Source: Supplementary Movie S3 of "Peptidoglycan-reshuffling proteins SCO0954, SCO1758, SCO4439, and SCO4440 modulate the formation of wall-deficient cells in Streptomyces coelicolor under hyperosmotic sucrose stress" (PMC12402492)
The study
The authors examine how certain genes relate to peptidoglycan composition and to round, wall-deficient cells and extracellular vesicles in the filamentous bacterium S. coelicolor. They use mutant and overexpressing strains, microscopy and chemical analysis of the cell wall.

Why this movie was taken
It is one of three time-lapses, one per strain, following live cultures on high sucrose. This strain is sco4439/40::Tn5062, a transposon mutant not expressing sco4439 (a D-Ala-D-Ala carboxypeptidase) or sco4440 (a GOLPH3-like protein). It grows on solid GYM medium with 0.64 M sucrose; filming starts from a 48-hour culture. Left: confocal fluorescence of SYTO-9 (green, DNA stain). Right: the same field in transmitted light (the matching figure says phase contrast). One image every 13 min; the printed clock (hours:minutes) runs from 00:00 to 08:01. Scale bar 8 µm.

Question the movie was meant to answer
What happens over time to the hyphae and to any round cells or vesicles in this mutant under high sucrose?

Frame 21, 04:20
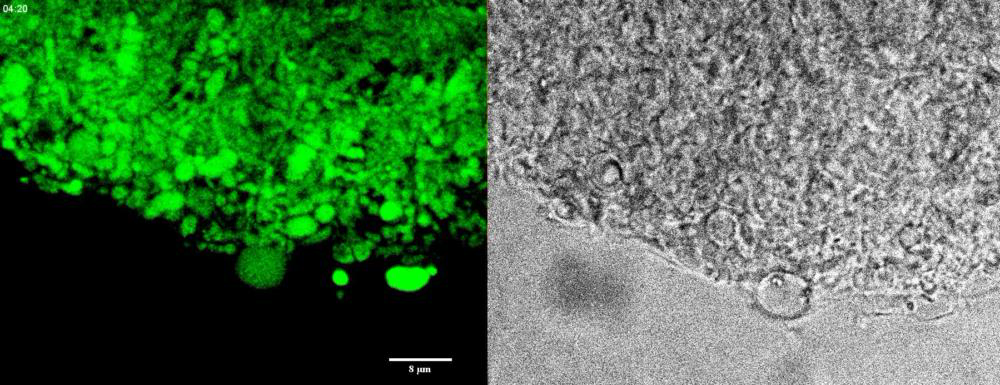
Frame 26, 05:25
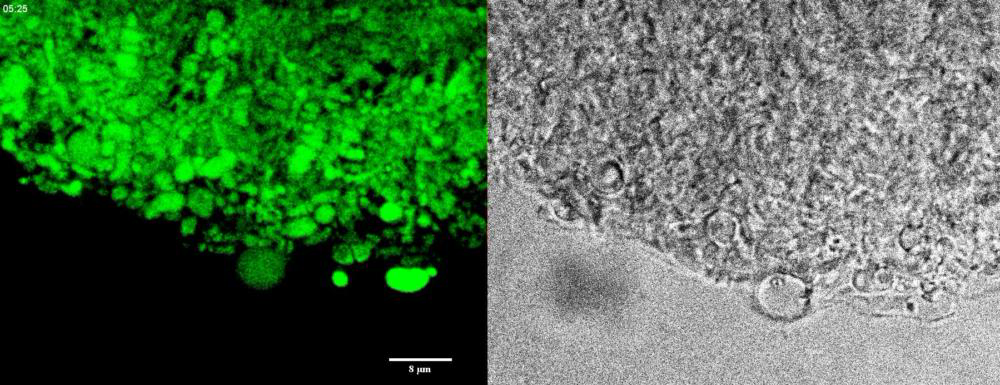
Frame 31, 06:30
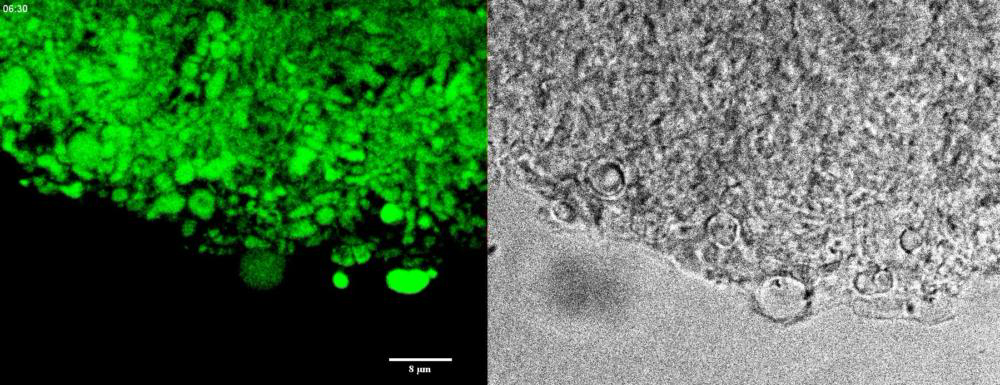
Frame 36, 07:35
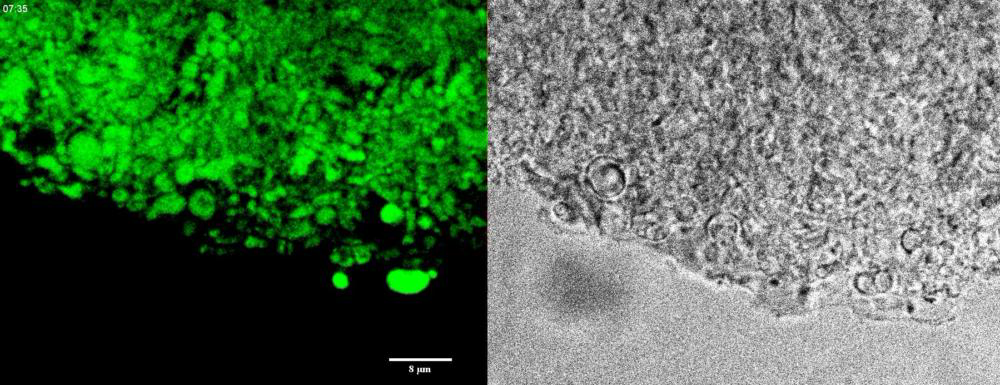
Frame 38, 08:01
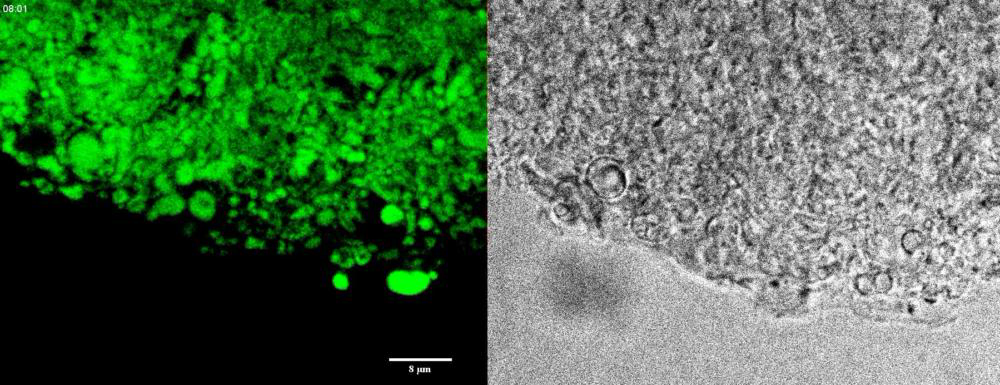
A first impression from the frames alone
A dilute round cell that had persisted over seven hours disappears within one 13-min interval, with no visible prior swelling. Seen: the 6-7 µm transmitted-light outline is still round at 07:09. At 07:22 both outline and SYTO-9 disc are gone, a low irregular residue remains, and neighbours keep their place and sharpness. Inference: the envelope ruptured. Purely hypo-osmotic inflation predicts widening first, and none is resolved, so a local membrane weakness, photodamage or dye damage is at least as likely. Nearby round bodies in the same medium survive, which argues against a general osmotic shock. It is a single event, so it cannot be tied to the loss of SCO4439 or SCO4440.

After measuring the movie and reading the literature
Large round Streptomyces cell bursts without clear swelling
One large round bacterial cell, seen at nearly constant size for seven hours, vanished within a single 13-minute gap and left a faint residue; the authors already show this same cell and say that it lysed.

What cannot be tested comes first. This movie has no membrane, wall or death stain, no supplied z-stack, no unilluminated control and no wild-type counterpart, and it is sampled every 13 minutes. Rupture is therefore inferred, and its cause is open. All claims rest on one cell.

In that cell the event is real. Between 07:09 and 07:22 its SYTO-9 signal goes from 80 grey levels to the display floor, and its transmitted-light rim falls to a score seen with no ring. Neighbours keep position, sharpness and brightness across the interval. A granule and a dark rim patch remain where they were, inside a low-contrast residue. Lysis in place is the best reading, about 93% likely; displacement out of plane is the main rival.

The claim of no visible swelling holds at a stated limit. Enlarging the last intact image by 10% shifts the measured radius by 1.75 px, well above the early scatter of 0.35 px; no such shift occurs. A rise of about 4.5% at frames 24-29 goes against strict constancy. The transmitted-light rim, fitted with a free centre, does not share it, so drift is likely, but a change of up to 5%, or a brief swelling between frames, is not excluded. The disc dims by nearly half beforehand. Adjacent margin cells dim in step, although the colony interior does not, so bleaching, dye loss or focus drift at the margin is more likely than a leak from this cell.

A screen for abrupt losses gives this one event here and none in Movie S2; Movie S1 drifts too much to test. The screen finds 16 of 25 erased blobs in this movie and 22 of 25 in S2, so the count is a minimum. Nothing links the event to SCO4439 or SCO4440.

The paper already reports it: some vesicles of this mutant lysed, with the large cell in Fig. 5c as the example. That figure shows this cell, rotated, before and after, with matching landmarks. Its rounder ghost suggests another focal plane or projection and argues against displacement, the first reader's own refuter. The labels 340' and 350' disagree with the clock (429 and 442 min) and equal frame numbers times ten, probably a labelling slip. Figs 1-4 are stills without a lysis sequence.

Beyond the source, K. viridifaciens S-cells can collapse and B. subtilis protoplasts often lyse in osmoprotective medium. Only a size limit and a note on regional dimming are added, so interest is low.

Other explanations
(1) Detached or moved out of plane: about 5%. For: no z-stack supplied, focus drifts over the movie. Against: granule and rim patch stay, Fig. 5c shows a ghost in place. 
(2) Display, focus-jump or splice artefact: under 1%; neighbours unchanged at the transition. 
(3) Trigger, given lysis: light or dye damage, a local membrane fault, and brief or small (5% or less) osmotic swelling all remain open; none can be ranked. For light or dye: 34 exposures with SYTO-9, plus FM5-95 according to the Methods. No unilluminated control exists. A single detected loss here and none in S2 speaks only weakly against it, since the screen misses 9 of 25 erased blobs in the main movie and 3 of 25 in S2. A colony-wide osmotic shock is unlikely because nearby round bodies survive. 
(4) Slow leak before rupture: not supported, because adjacent margin cells dim alike; not excluded, since the interior did not dim and focus drifts. 
(5) Collapse through filamentous outgrowth, as in K. viridifaciens: no outgrowth seen.

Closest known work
Nearest: PMC12402492 (source, opened): the same cell, reported as lysed. Left as new: only the size and regional-dimming measurements for one cell. 
PMC6279842 (opened, passages): K. viridifaciens S-cells lost 60% viability on dilution in water, and one collapsed during outgrowth. Differs: species and trigger. 
PMC4510147 (opened, passages): B. subtilis protoplasts in osmoprotective medium often lysed in time-lapse (94% of 36 ispA+, 35% of 23 ispA-), and oxidative damage limits L-form growth. Differs: growing protoplasts and defined mutations. 
PMC13238533 (opened, passages): same group's follow-up on wild type; no lysis event in the passages read. 
PMC4834629 (abstract only): explosive lysis in P. aeruginosa, endolysin dependent; not tested here.

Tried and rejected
Cell-specific dye leak before rupture: not supported. Swelling: +4.5% in green at frames 24-29, not matched by the free-centre rim fit. Shrinkage from green width: not accepted, confounded. Recurrence in Movie S1: not measurable because of drift. Fig. 5c as a different event at 340-350 min: rejected, disc present at those clock times and landmarks match frames 34-35. Search on SYTO-9 phototoxicity in wall-deficient bacteria: no direct match.

